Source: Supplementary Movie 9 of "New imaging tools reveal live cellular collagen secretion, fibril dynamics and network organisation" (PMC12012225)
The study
The authors tag the type I collagen α2 chain with the bright fluorescent protein mNeonGreen (mNG-Col1α2), express it in human cell lines, and film its transport inside cells and its deposition outside them.

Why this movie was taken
It is a second example of Saos-2 human osteosarcoma cells transfected with mNG-Col1α2 and co-stained with SiR-tubulin, with no drug treatment stated. Green is mNG-Col1α2, which labels collagen-containing carriers; white is microtubules. TrackMate particle tracking is overlaid: the circles appear to mark detected particles and the coloured lines their tracks. The caption does not give the meaning of the individual track colours. Single merged panel, live Airyscan confocal imaging, one frame every 1.63 s, 30 frames (about 47 s). No clock is printed, and the length of the white scale bar is not stated for this movie.

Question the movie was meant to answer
How do the collagen-containing carriers behave over time, and how do their positions and paths relate to the microtubules?

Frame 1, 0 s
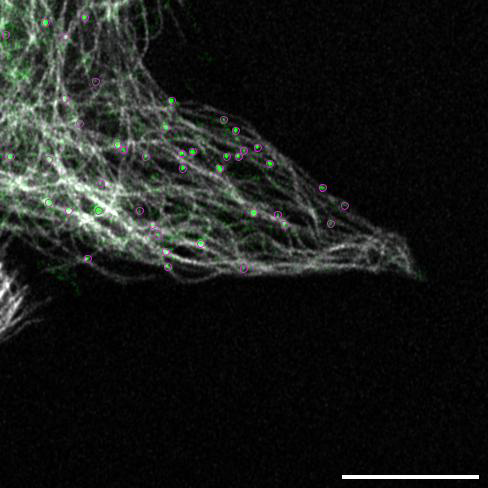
This Saos-2 osteosarcoma cell makes type I procollagen and extends a tapering protrusion filled with microtubules, the tracks along which its collagen carriers could travel. In collagen-secreting cells generally, α1 and α2 chains fold into a triple helix in the ER, leave at ER exit sites, pass through the Golgi and reach the surface in membrane carriers. Kinesins typically pull such carriers toward microtubule plus ends, usually at the periphery, and dynein pulls them back. The movie tests whether carriers here make directed runs, pause or jiggle, and whether their paths follow microtubules.

At the start, mNG-Col1α2 sits in about forty detected puncta of unequal brightness, scattered from the cell body well into the protrusion but almost absent from its narrow tip. A hazier, mesh-like mNG-Col1α2 signal toward the cell body is probably collagen still in the ER. SiR-tubulin shows microtubules running mostly lengthwise, bundled densely along one margin, converging toward the tip and curving within it. Many puncta lie on or beside filaments, but in so dense an array some overlap is expected by chance, so position alone does not show attachment. Nor does one frame give direction, or tell secretory carriers from ER exit sites or degradative compartments; motion will help with the first more than the second.

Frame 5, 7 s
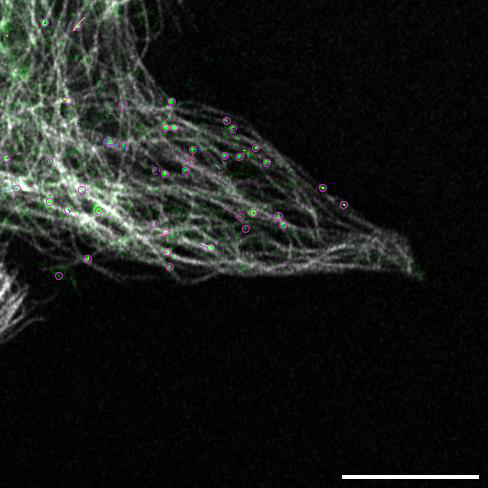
The cell pulls one collagen carrier rapidly inward while most others stay put or jiggle within about their own width. A bright mNG-Col1α2 carrier halfway along the protrusion hardly moves until 2 s, then heads back toward the cell body in three nearly straight steps of three to four widths each and stops by 7 s beside another punctum. It covers close to half the scale bar's length. The overlay does not link these steps, but one bright punctum vanishes from each place as a similar one appears farther along the line. Dynein is the likely motor if minus ends lie inward here; in ER-to-Golgi transport of another cargo dynein moves carriers inward against kinesin-1 [PMC4021352], so this could be a pre-Golgi carrier, although recycling or degradative traffic would look similar.

Other carriers move less. One in the mid-protrusion runs outward about four widths in 3 s and slows, one in the lower protrusion creeps toward the tip, one nearer the cell body shifts inward and partly returns, and one in the upper cell moves quickly for 3 s, then backtracks. Transport is therefore bidirectional, and the microtubule array barely shifts, so bulk movement does not explain these paths. Lost or new detections do not demonstrate fusion or secretion, and no carrier is seen to enter the narrow tip.

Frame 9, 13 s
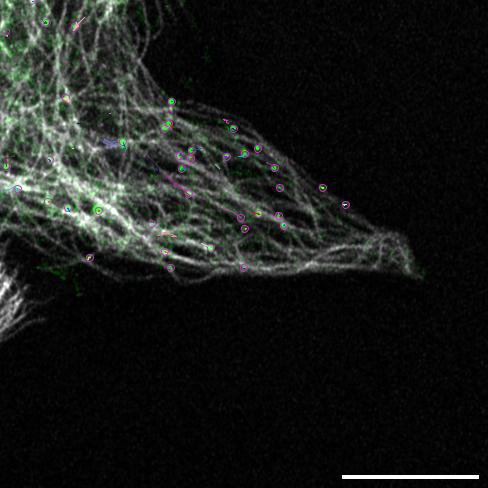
A collagen carrier is now driven outward and then stopped, the counterpart of the earlier inward run. In the middle of the protrusion, an mNG-Col1α2 carrier moves diagonally away from the cell body in steps of about two to three widths from 7 to 11 s, then barely moves by 13 s. It continues the line of the carrier that set out there in the first 3 s, so this may be one trip broken by a slow stretch. Its nearly straight path lies close to the local microtubule direction, supporting motor transport over free diffusion, and its steps are shorter than the inward runner's. Outward movement probably means kinesin if plus ends point outward here, but polarity is not labelled. The stop could reflect motor detachment, an opposing dynein, or an obstacle such as a filament crossing.

The carrier near the cell body that had shifted inward completes its return, mostly in the last step, and ends against a neighbour. Higher in the protrusion, the inward runner and the punctum it stopped beside draw closer; neither encounter demonstrates fusion. The carrier in the lower protrusion now holds its place, so the same carrier can move and then pause. Most others still jiggle, the microtubule array is largely unchanged, and no tracked carrier enters the tip.

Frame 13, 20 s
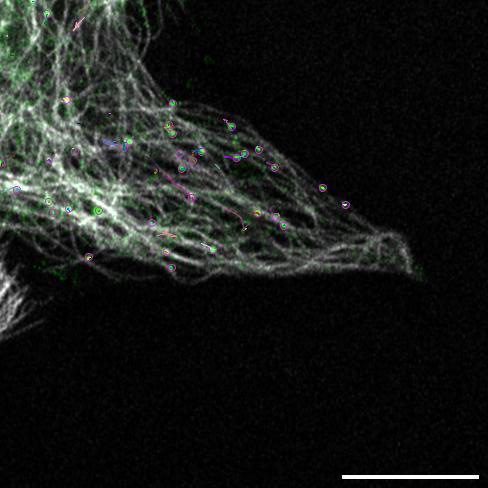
The cell now moves its collagen carriers in smaller bouts, and carriers that had come together part again. In the upper-middle protrusion, one mNG-Col1α2 carrier sits still until 16 s, then steps toward the tip and stops beside a neighbour. Another carrier close by also shifts outward, in two short steps separated by a pause, back along its own earlier track. It leaves a neighbour behind. Retracing a path in both directions fits opposing motors on the same microtubule, though a parallel one would look the same.

Nearer the cell body, the carrier and neighbour that had met at 13 s resolve into two puncta by 18 s, so that contact was probably a close passage or brief tether rather than fusion. Where the fast inward runner had stopped, the close pair also parts by 18 s as one member shifts outward, though which of the two left is uncertain. The mid-protrusion runner only creeps, so its stop is a sustained pause. Two puncta along the outer margin hold fixed positions, perhaps as docked carriers or collagen already outside. Several detections are lost, with nothing to identify these as secretion.

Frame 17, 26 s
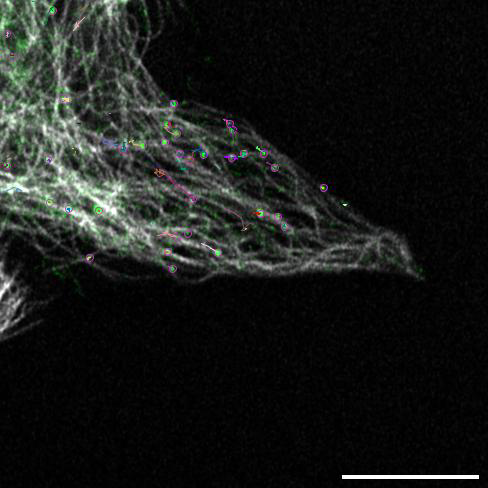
A second collagen carrier is pulled rapidly inward. In the upper-middle protrusion, a bright mNG-Col1α2 carrier that has stayed among its neighbours since the start leaves its place after 23 s and is found about two widths toward the cell body at 24 s and about four widths farther by 26 s, on a nearly straight line. The overlay ends its track instead of following it, but the loss of one bright punctum and the appearance of a similar one along the line are best read as a single carrier. Its direction and large step resemble the first inward run and again suggest dynein, if minus ends lie inward. A lasting stop therefore need not end a trip.

Other carriers move less. Nearer the cell body, one of the two puncta that had met steps outward after 24 s and clearly leaves its partner, strengthening the case against fusion. The early runner in the lower protrusion begins a small step toward the tip, in line with its old path. A third carrier, close to where the mid-protrusion runner began, moves outward by about its own width by 24 s, then partly returns, consistent with weak or opposed motor pulling. Another creeps outward beside the outer margin.

One margin punctum drops out of detection at 21 s and is detected again in place at 23 s, so a lost detection cannot be read as secretion. The main microtubule array persists, and no tracked carrier enters the tip.

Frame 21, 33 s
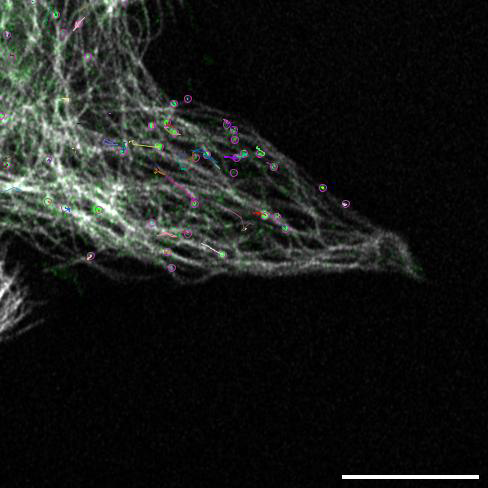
Carriers now run in both directions within the same stretch of protrusion. The second inward runner takes another large step toward the cell body by 28 s, then stops by 31 s, having covered more than a third of the scale bar's length since 23 s. Meanwhile the mNG-Col1α2 carrier that had left its partner near the cell body takes two similar-sized steps outward between 26 and 29 s, then nearly stops until 33 s. Its straight path runs along the lengthwise microtubules, which again fits motor-driven transport better than diffusion and confirms the separation.

Reversals occur too. A carrier in the upper-middle protrusion advances outward until 31 s and by 33 s has jumped back near its starting place, probably because an opposing motor took over. Just above the outward runner, another carrier steps outward by about its own width by 31 s and slips back by 33 s. The carrier creeping along the outer margin also slips partly back.

The lower-protrusion runner takes one more step of about its own width by 28 s, then stops, and the mid-protrusion runner only inches forward. Margin detections again drop out and return in place, which argues against reading losses as secretion. The microtubule array persists, and no tracked carrier enters the tip.

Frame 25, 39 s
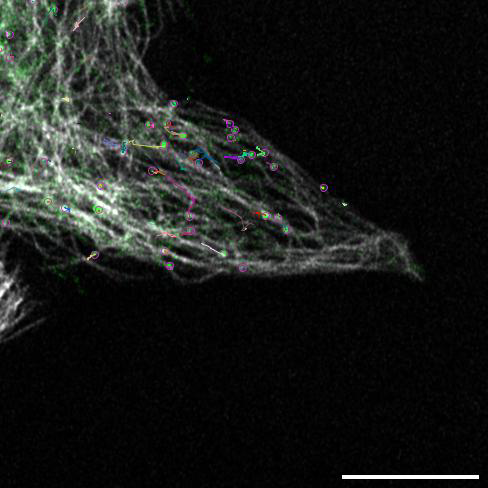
One carrier completes a fast inward return while another changes course. The upper-middle carrier that had reversed at 33 s probably makes one further inward step of four to five widths by 34 s, then stops among its old neighbours, so its outward advance is more than undone. The overlay links its track to a fainter neighbour, but only the bright punctum at the inward site matches it. A switch from slow outward to fast inward movement fits opposed motors on one carrier.

After its earlier diagonal run and long pause, the mid-protrusion mNG-Col1α2 carrier turns sharply between 33 and 36 s, heads across the protrusion toward the dense margin bundle, and stops by 38 s. This could reflect transfer to a crossing microtubule, but the small steps, well off the dominant microtubule direction, could also be tethered drift or movement of the filament itself; no single supporting filament can be resolved.

Nearer the cell body, the recent outward runner pauses until 36 s, advances slightly by 38 s, then stops. The carrier just above it, which had slipped back earlier, is found farther out at 39 s along much the same path. In the upper-outer protrusion, one carrier of a close pair also shifts outward, mostly after 38 s. Most others hold their places, and no tracked carrier enters the tip.

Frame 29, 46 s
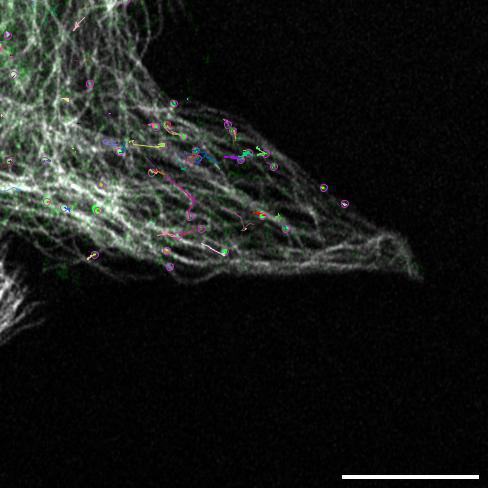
Collagen carriers remain mostly paused, with one short new outward move. Beside the dense margin bundle, an mNG-Col1α2 carrier shifts outward by roughly two widths between 39 and 42 s, then holds. Its path is roughly lengthwise but angles slightly off the bundle, so it probably uses a neighbouring microtubule. It goes undetected at 41 s, so the track bridges a gap and a linking error is possible.

The mid-protrusion carrier that turned toward this bundle stays where it stopped and has not moved along it. The runner from near the cell body also jiggles in place. Just above it, a carrier creeps outward by about its own width in small increments, which could be weak motor pulling or movement of a tether.

One outer-margin punctum regains detection at its old site, while a punctum by the bundle is lost, which is not evidence of secretion. Across 46 s, brief runs roughly along persistent microtubules alternate with long pauses and reversals, and no tracked carrier reaches the tip.

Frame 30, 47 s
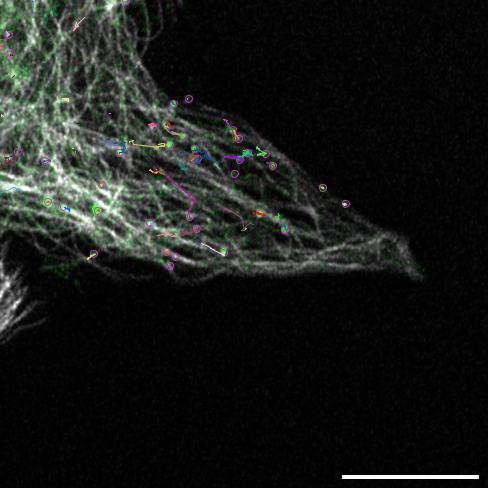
The cell restarts one paused collagen carrier in this last 1.6 s step, while most others stay where they were. The runner from near the cell body, which had jiggled in place, moves outward by about its own width, roughly in line with its earlier run. That probably reflects motors pulling again on the same or a parallel microtubule, but one step cannot establish a new run.

In the upper-outer protrusion, both members of the close pair are tracked outward together. They may share a moving microtubule or tether, but one now lies almost where its partner was, so swapped links could look the same. Beside the margin bundle, another mNG-Col1α2 carrier slips slightly inward, while the mid-protrusion carrier that had turned still holds.

Detections come and go without evidence of secretion. The movie ends as it began: brief, often reversible moves among persistent microtubules, mostly paused carriers, and no tracked carrier in the narrow tip.

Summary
This Saos-2 cell carries mNG-Col1α2 in discrete puncta through a microtubule-filled protrusion, where most carriers stay paused or jiggle and a few run, in both directions. The fastest movements go inward: a bright mid-protrusion carrier ran toward the cell body from 2 to 7 s, covering close to half the scale bar, and a second did much the same from 23 to 28 s. A third advanced outward until 31 s and was back among its neighbours by 34 s. Outward moves were slower or shorter: a carrier ran diagonally outward from 7 to 11 s, then stopped; another, from a pair near the cell body that met at 13 s and was separate by 18 s, ran outward from 24 to 29 s. The mid-protrusion carrier turned across the protrusion between 33 and 36 s and stopped by 38 s. One carrier beside the margin bundle shifted outward from 39 to 42 s, and one more step came at 47 s. Known biology suggests dynein and kinesin, though neither is labelled. The main microtubule array persisted, and no tracked carrier reached the narrow tip.

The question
The movie answers partly. It clearly shows long pauses, brief directed runs, restarts and reversals. The overlay leaves out the fast inward runs, whose steps it does not link, so its tracks alone give too slow and too outward a picture. The link to individual microtubules is weaker. The two long inward runs lie about 15° from the local microtubule direction, but randomly shifted copies of the first path fit almost as well (16°); the second stands out more (28° for shifted copies). Single supporting filaments are not resolved, and the sharp turn cannot be assigned to a filament switch. With no polarity marker and no drug treatment stated, this movie cannot show which motors act or that microtubules are required. In what is, by file order, the authors' movie of colchicine-treated Saos-2 cells, most tracks stay short, though some microtubules and longer tracks remain near the organising centre. Secretion is not demonstrated here.

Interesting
The longest, fastest runs head toward the cell body, not the surface. They could be pre-Golgi carriers drawn in by dynein, as in ER-to-Golgi transport of another cargo [PMC4021352], or collagen being recycled or degraded. I am fairly sure of the runs, less sure of the links between frames, and guessing at their identity. Faster filming with ERGIC, Golgi and lysosome markers would help.

Carriers that meet can separate again, as the pair near the cell body did. This could mean a brief tether or shared track without fusion. I am fairly sure they parted, but not that they touched. Two-colour pulse-labelled collagen would test for content mixing.

Tracked carriers avoid the narrow tip although microtubules fill it, while faint mNG-Col1α2 signal persists at its very end, perhaps deposited collagen, ER or background. The absence is clear for 47 s only, and its cause is a guess. Longer filming with a plus-end marker, and antibody staining without permeabilisation, would help.

Some outer-margin puncta hold position for most of the movie, dropping out of detection and returning in place. They may be docked carriers or extracellular collagen. I am confident they are nearly immobile, but not of their identity. A surface-quenching dye or a pH-sensitive collagen tag, with TIRF imaging, would distinguish these.

